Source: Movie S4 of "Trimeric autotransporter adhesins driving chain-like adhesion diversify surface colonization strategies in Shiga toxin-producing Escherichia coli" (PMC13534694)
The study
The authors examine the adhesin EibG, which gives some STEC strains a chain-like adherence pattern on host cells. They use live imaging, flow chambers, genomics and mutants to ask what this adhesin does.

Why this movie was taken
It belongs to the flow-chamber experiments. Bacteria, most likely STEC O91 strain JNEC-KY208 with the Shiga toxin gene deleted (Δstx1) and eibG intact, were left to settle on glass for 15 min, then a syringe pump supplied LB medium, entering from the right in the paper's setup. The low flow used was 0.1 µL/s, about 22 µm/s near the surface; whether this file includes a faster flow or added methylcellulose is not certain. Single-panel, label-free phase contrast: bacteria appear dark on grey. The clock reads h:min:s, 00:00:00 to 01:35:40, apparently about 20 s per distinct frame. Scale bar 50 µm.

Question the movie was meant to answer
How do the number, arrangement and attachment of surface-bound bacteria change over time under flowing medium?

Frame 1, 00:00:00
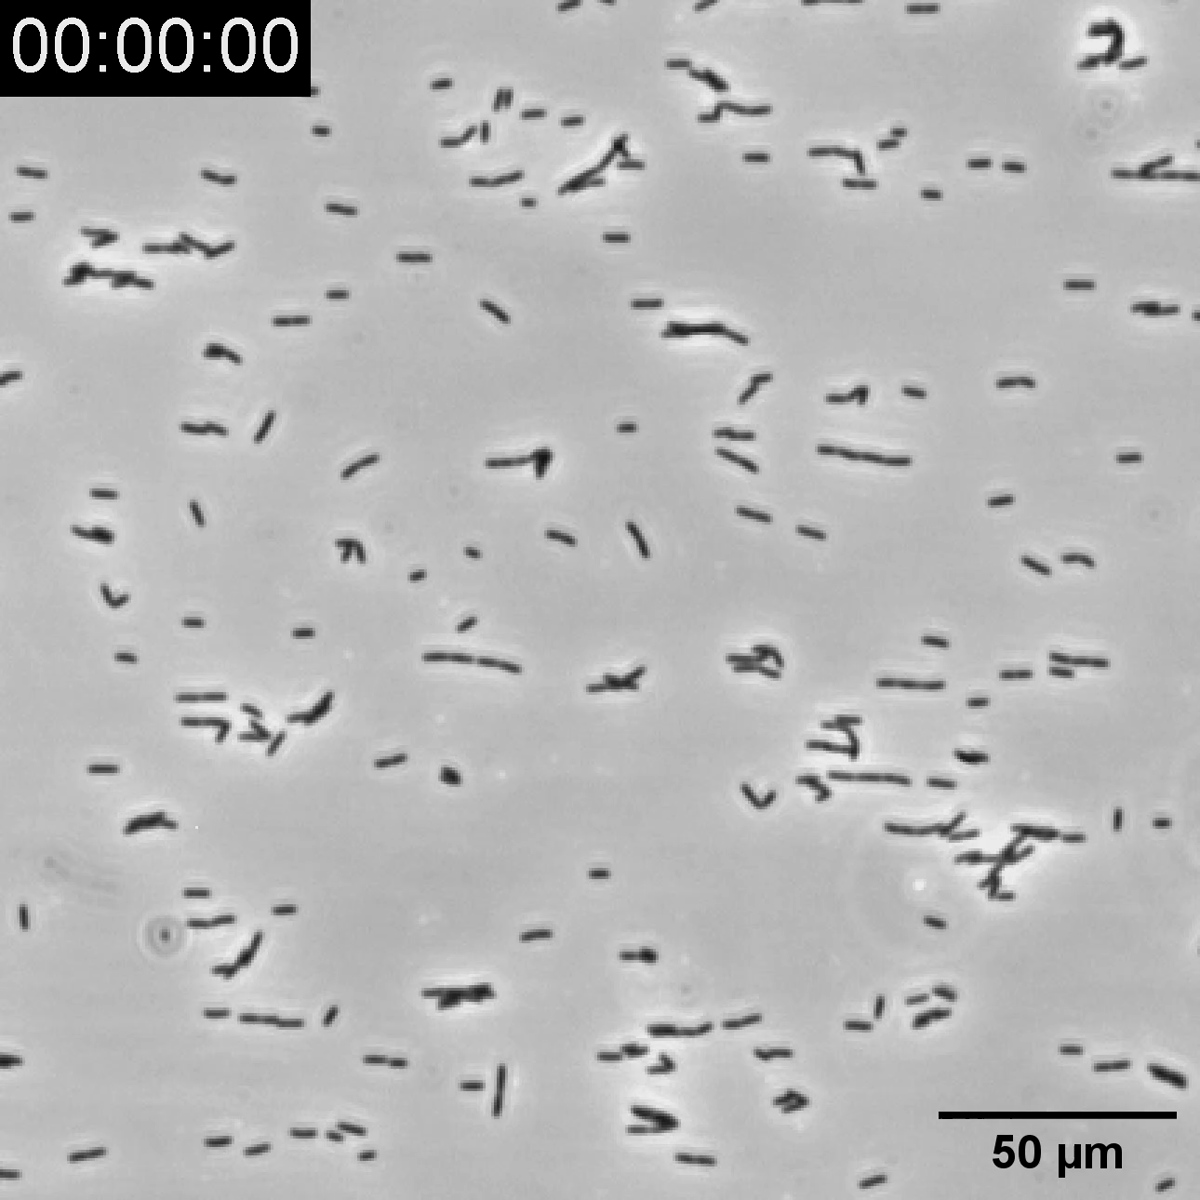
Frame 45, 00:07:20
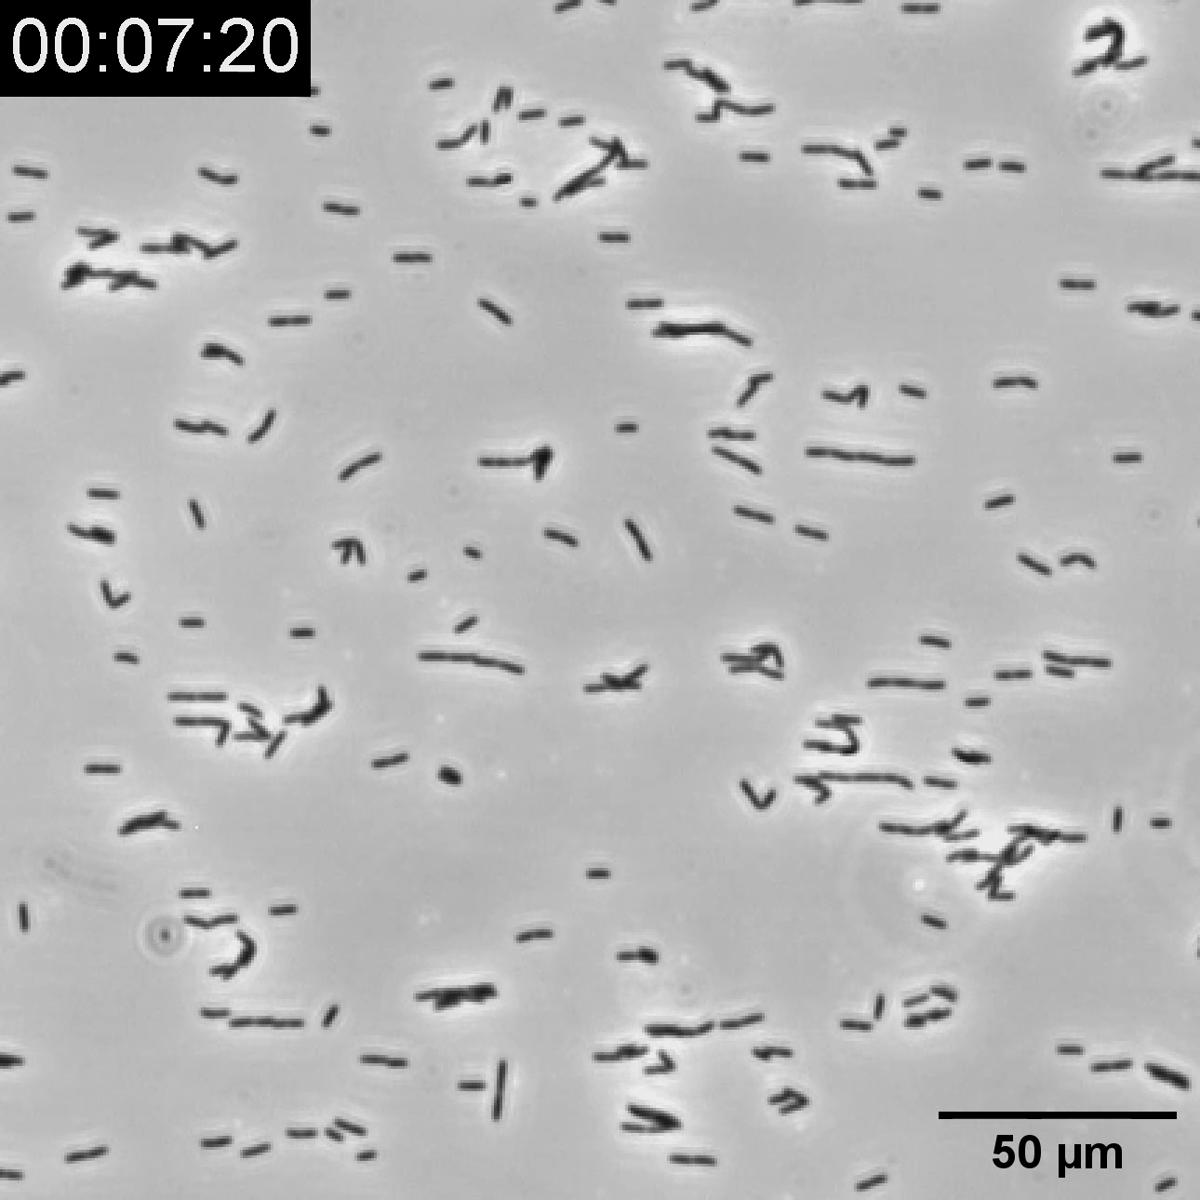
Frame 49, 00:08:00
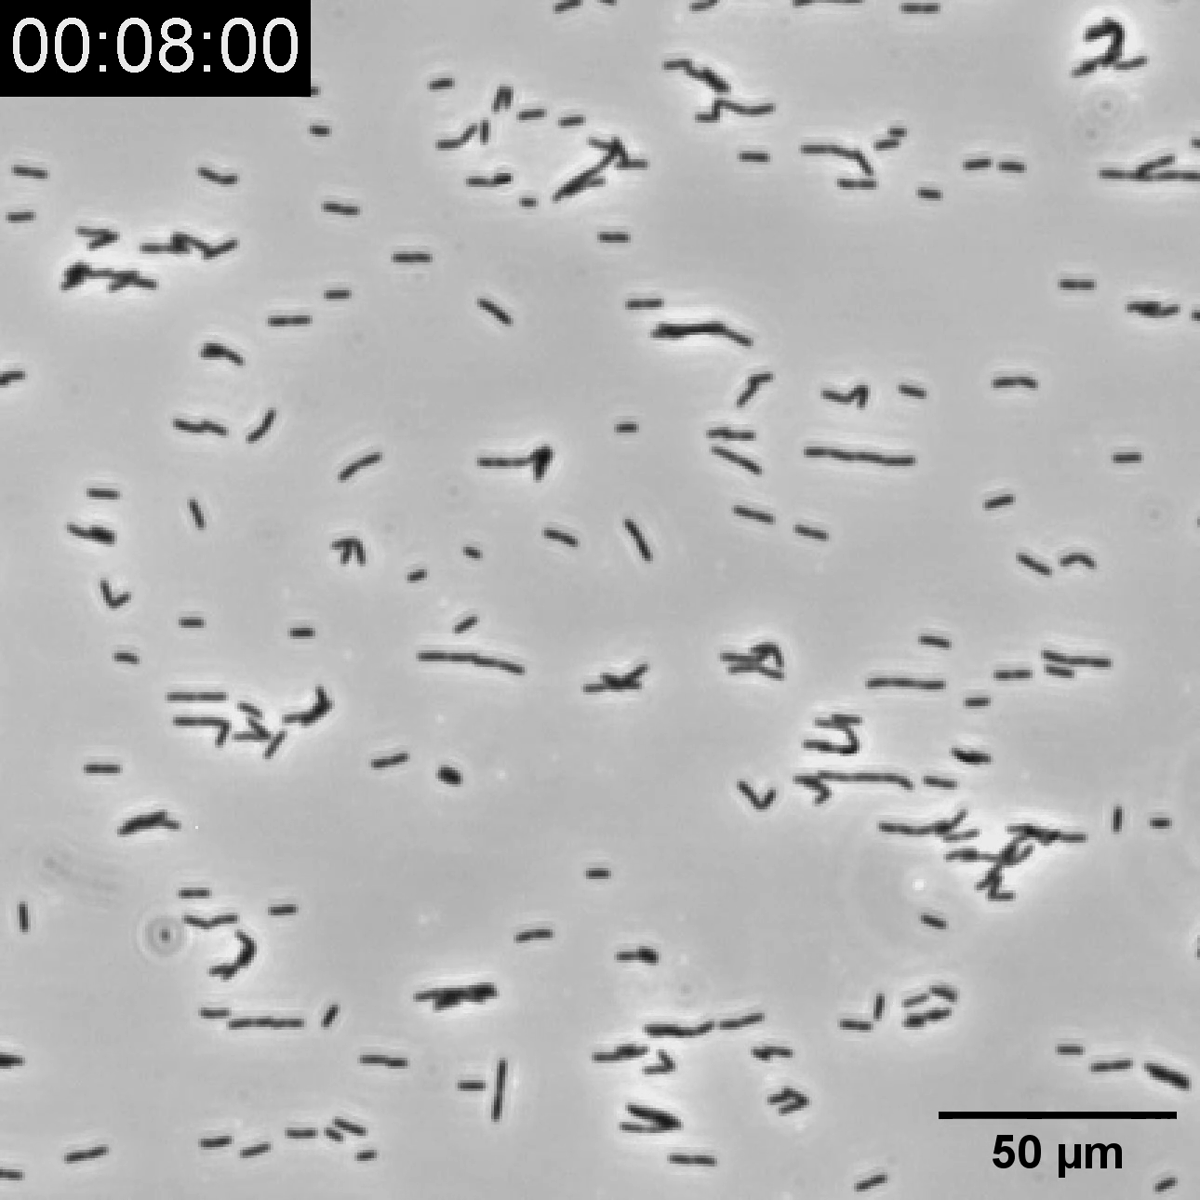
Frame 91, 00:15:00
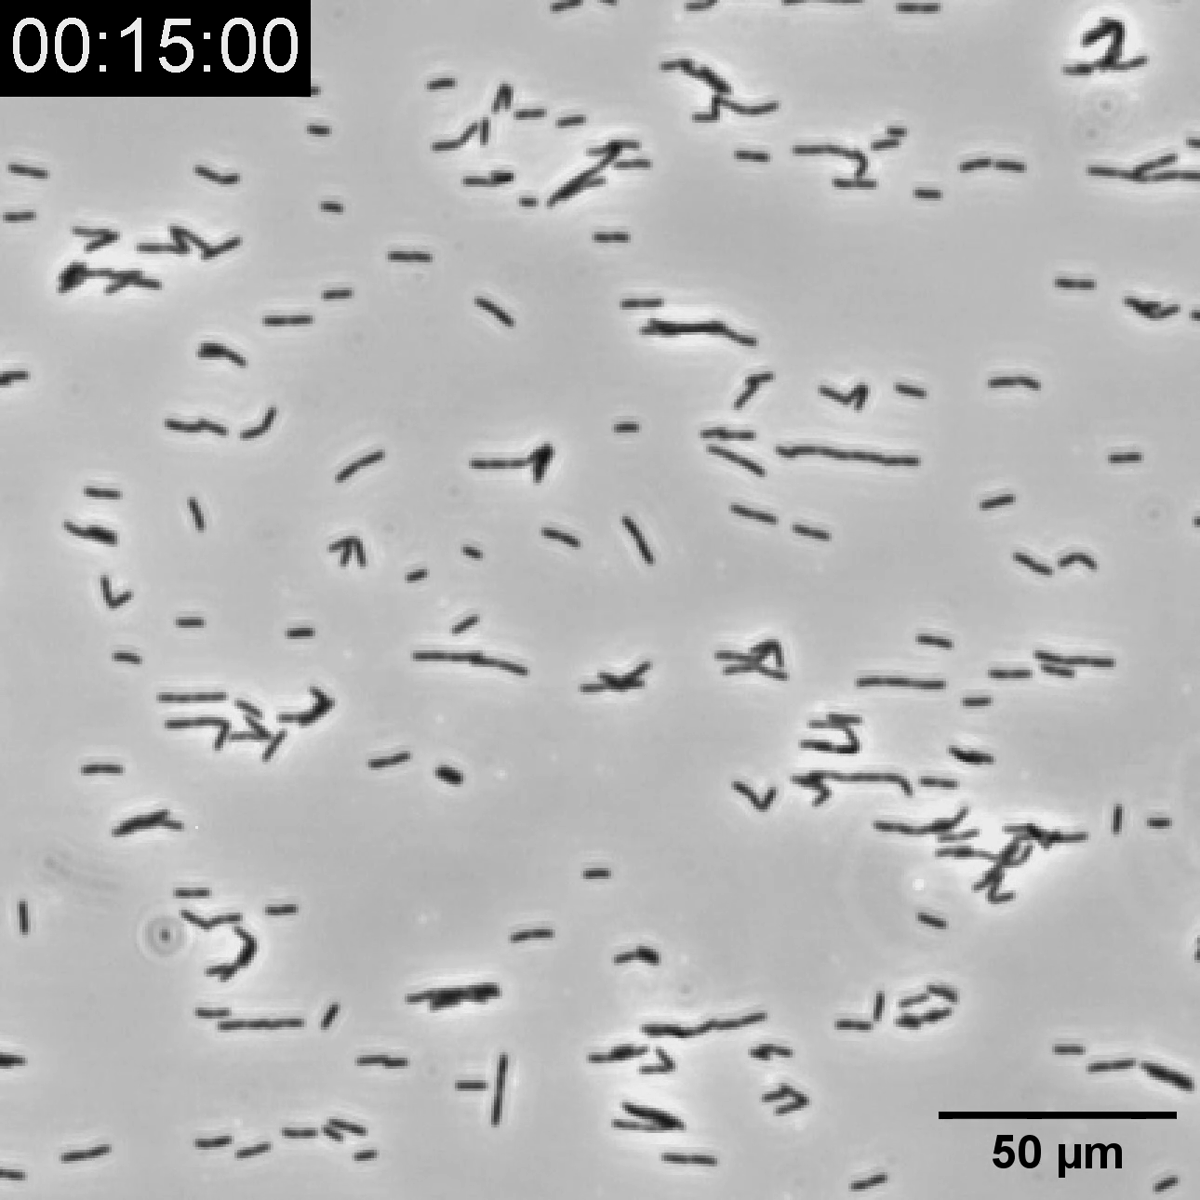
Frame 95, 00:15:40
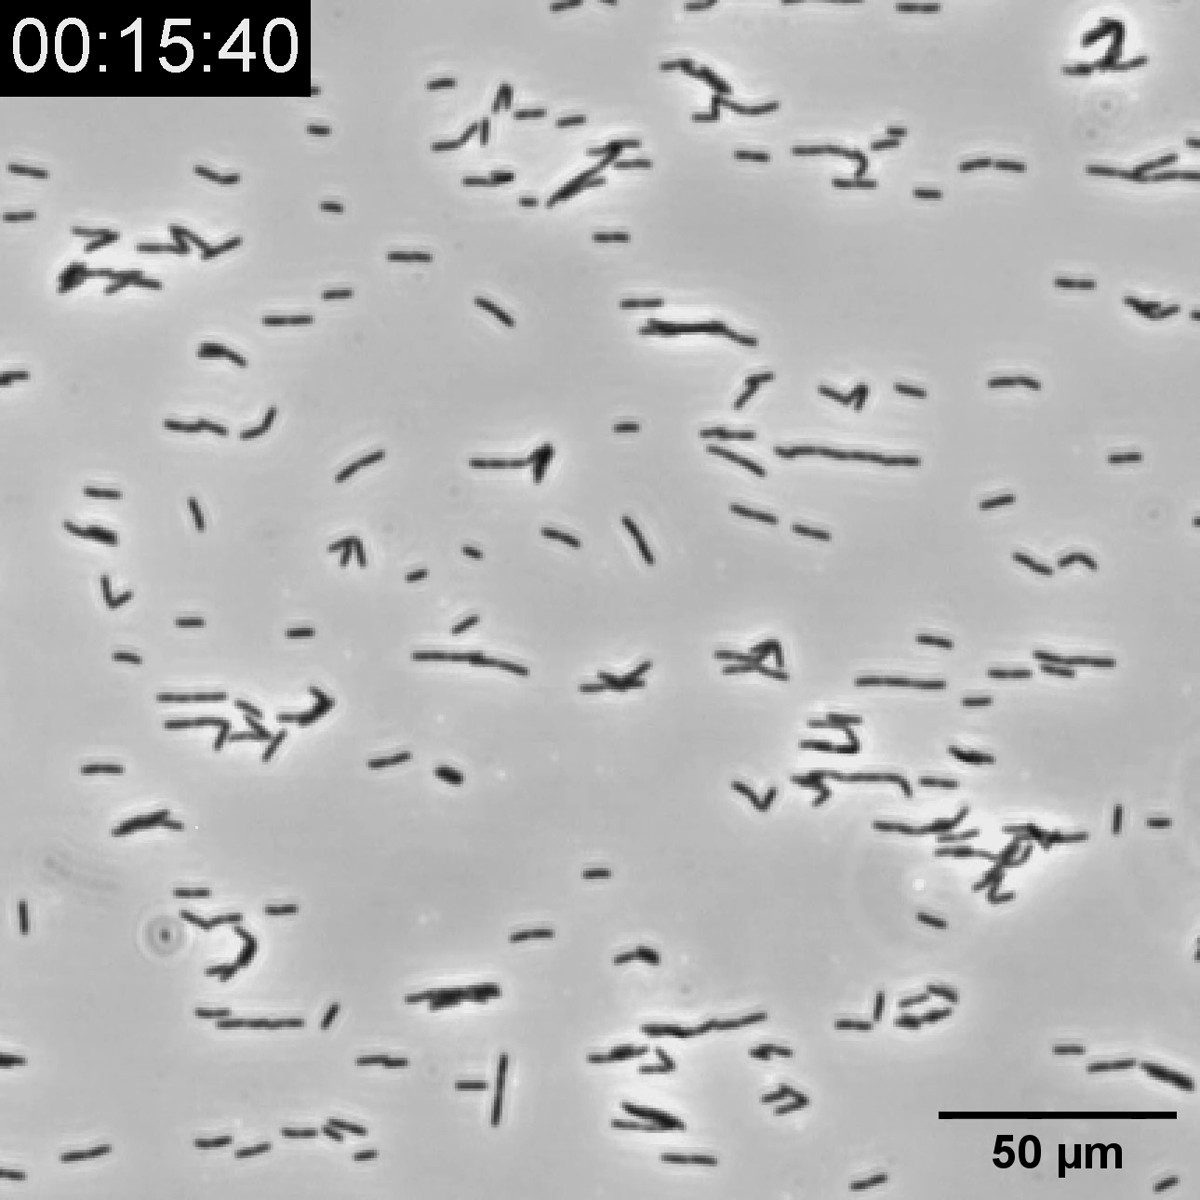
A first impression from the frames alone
Crosswise founders stay crosswise for tens of minutes, so the hold is not always a single upstream point. Seen: the two crosswise rods are not turned into line by the flow. The one at the downstream edge stays straight and perpendicular until about frame 312-361, then bends and curls; the other is still largely perpendicular late in the movie. Other crosswise chains sweep both ends downstream around a held middle. Flow-aligned chains instead keep the upstream end still and grow downstream. Inference: a cell on a single pivot should weathervane, so these founders probably hold along their length or at both poles, while later daughters hold weakly. In aligned chains, drag may break contacts one by one until only the upstream one remains. The anchor site would then depend on orientation to the flow rather than on a fixed adhesive pole.

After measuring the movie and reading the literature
Some crosswise bacteria grow around a held middle
In one film of bacteria growing under flow, six of eight measured cells lying at more than 45 degrees to the flow grew about equally from both ends around a still middle, one of them staying straight for 59 minutes, whereas 39 of 70 cells lying along the flow grew from a fixed upstream end.

The observation is real. The downstream-edge rod lies 85 degrees to the flow, stays straight for 59 minutes, turns under 4 degrees and triples in length, growing almost equally at both ends. Its ends then fold downstream 12-17 minutes apart, leaving a bracket. The second rod behaves alike to frame 300, when neighbours reach it. Of 8 founders at 60 degrees or more, 6 turned under 6 degrees and 2 bent by 16-21, over clean windows of very different length. Three other crosswise founders bend both ends round a held middle.

Across the field, 6 of 8 founders above 45 degrees grow about their middle and none from an upstream end; 39 of 70 aligned founders keep the upstream end fixed and 22 are mid-held. So the rule for aligned chains is only about half true.

The reader's interpretation is partly supported. The hold is not always one upstream point. It is not at both poles in the two named rods, whose ends advance 3-6 um. Progressive loss of contacts during the film is contradicted: early and late fixed points agree (n=55, rho 0.81), the median rises slightly, and 0 of 16 mid-held founders became end-held.

What causes the link between hold and angle is untested, because the cells were washed before filming. My preferred reading is that end-held cells had already swung into line while mid-held ones could resist. Upstream-held founders number 39, 3 and 0 with rising angle. In one flow disturbance, 22 aligned end-held rods swung a median 3.8 degrees and 9 mid-held ones 0.6 (p=0.005), though the largest swings were alike and the mid-held rods slightly shorter.

Several results go against it. Mid-held founders are themselves mostly aligned, 22 of 32, so injection flow may have laid cells in line. In S3 only 2 of 13 crosswise founders are mid-held, and half of 24 swing over 20 degrees. S4, at the same low stress as S3, resembles the main film, so stress alone is not the account. Two-class mixture fits fail. A pivot at the exact centre feels no net torque, so lack of turning is weaker evidence than the reader supposed; only the one-armed stage of one rod argues against it.

The paper, as far as I read it, does not report this; its main figure images could not be opened. The film is S5 by description. Polar adhesion measured from growth asymmetry is known in E. coli (PMC5856753); the relation to flow angle in EibG chains is what may be new.

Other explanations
On why fixed point and angle go together:
1. Contacts broken one by one by drag (the reader's idea), about 15%. Against: no fall of f during the film (median 0.12 early, 0.17 late, a rise, p=0.001; 0 of 16 convert). Breaking before the film is not excluded.
2. Cells laid down in line by the injection flow, whatever their hold, about 20%. For: 22 of 32 mid-held founders are aligned. Against: does not explain why end-held ones are never crosswise in the main film. Untested.
3. Chance from small numbers (8 crosswise founders) or the straight-rods-only filter, about 15%.
On how crosswise rods are held:
4. Balanced pivot near the centre, about 25%. For: f 0.42-0.52 in 6 of 8. Against: one-armed stage of rod 109, one rod only.
5. Both poles held, about 3% in this film: in the two named rods ends advance 3-6 um, and in 109 they later swing free.
6. Neighbours or debris: not for 109 before frame 541 or so; real for 102 after about frame 305.
7. Artefact (no flow, drift, repeated frames), about 1%: neighbours grow and bend downstream, drift is small, frames differ.

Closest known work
PMC5856753 (Duvernoy 2018; opened, passages only): uses the shift of the cell centre per elongation, much the same measure, and shows adhesion stronger at the old pole in E. coli. Left as new: its relation to angle in flow, in unseparated EibG chains. PMC13534694 (source; opened): does not report it in what I read. PMC6274349 (not opened; abstract): filamentous E. coli aligned and retained under shear on surfaces of differing affinity; may be closer than I know. PMC3879274 (not opened): bending of filamentous E. coli by flow.

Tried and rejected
First segmentation returned nothing, replaced in a check. First S3 pass used a wrong scale, discarded and rerun at 3.24 px/um. S3 angle against time from flow onset was noisy and is not used. Mixture fits do not support exactly two classes in the main film or S4. Crosswise stems surviving fast flow in S4 are tangled with neighbours and not counted. Ring registration for drift was unreliable. A count of both ends of crosswise chains through the bending stage was not made; bracket shapes are by eye.

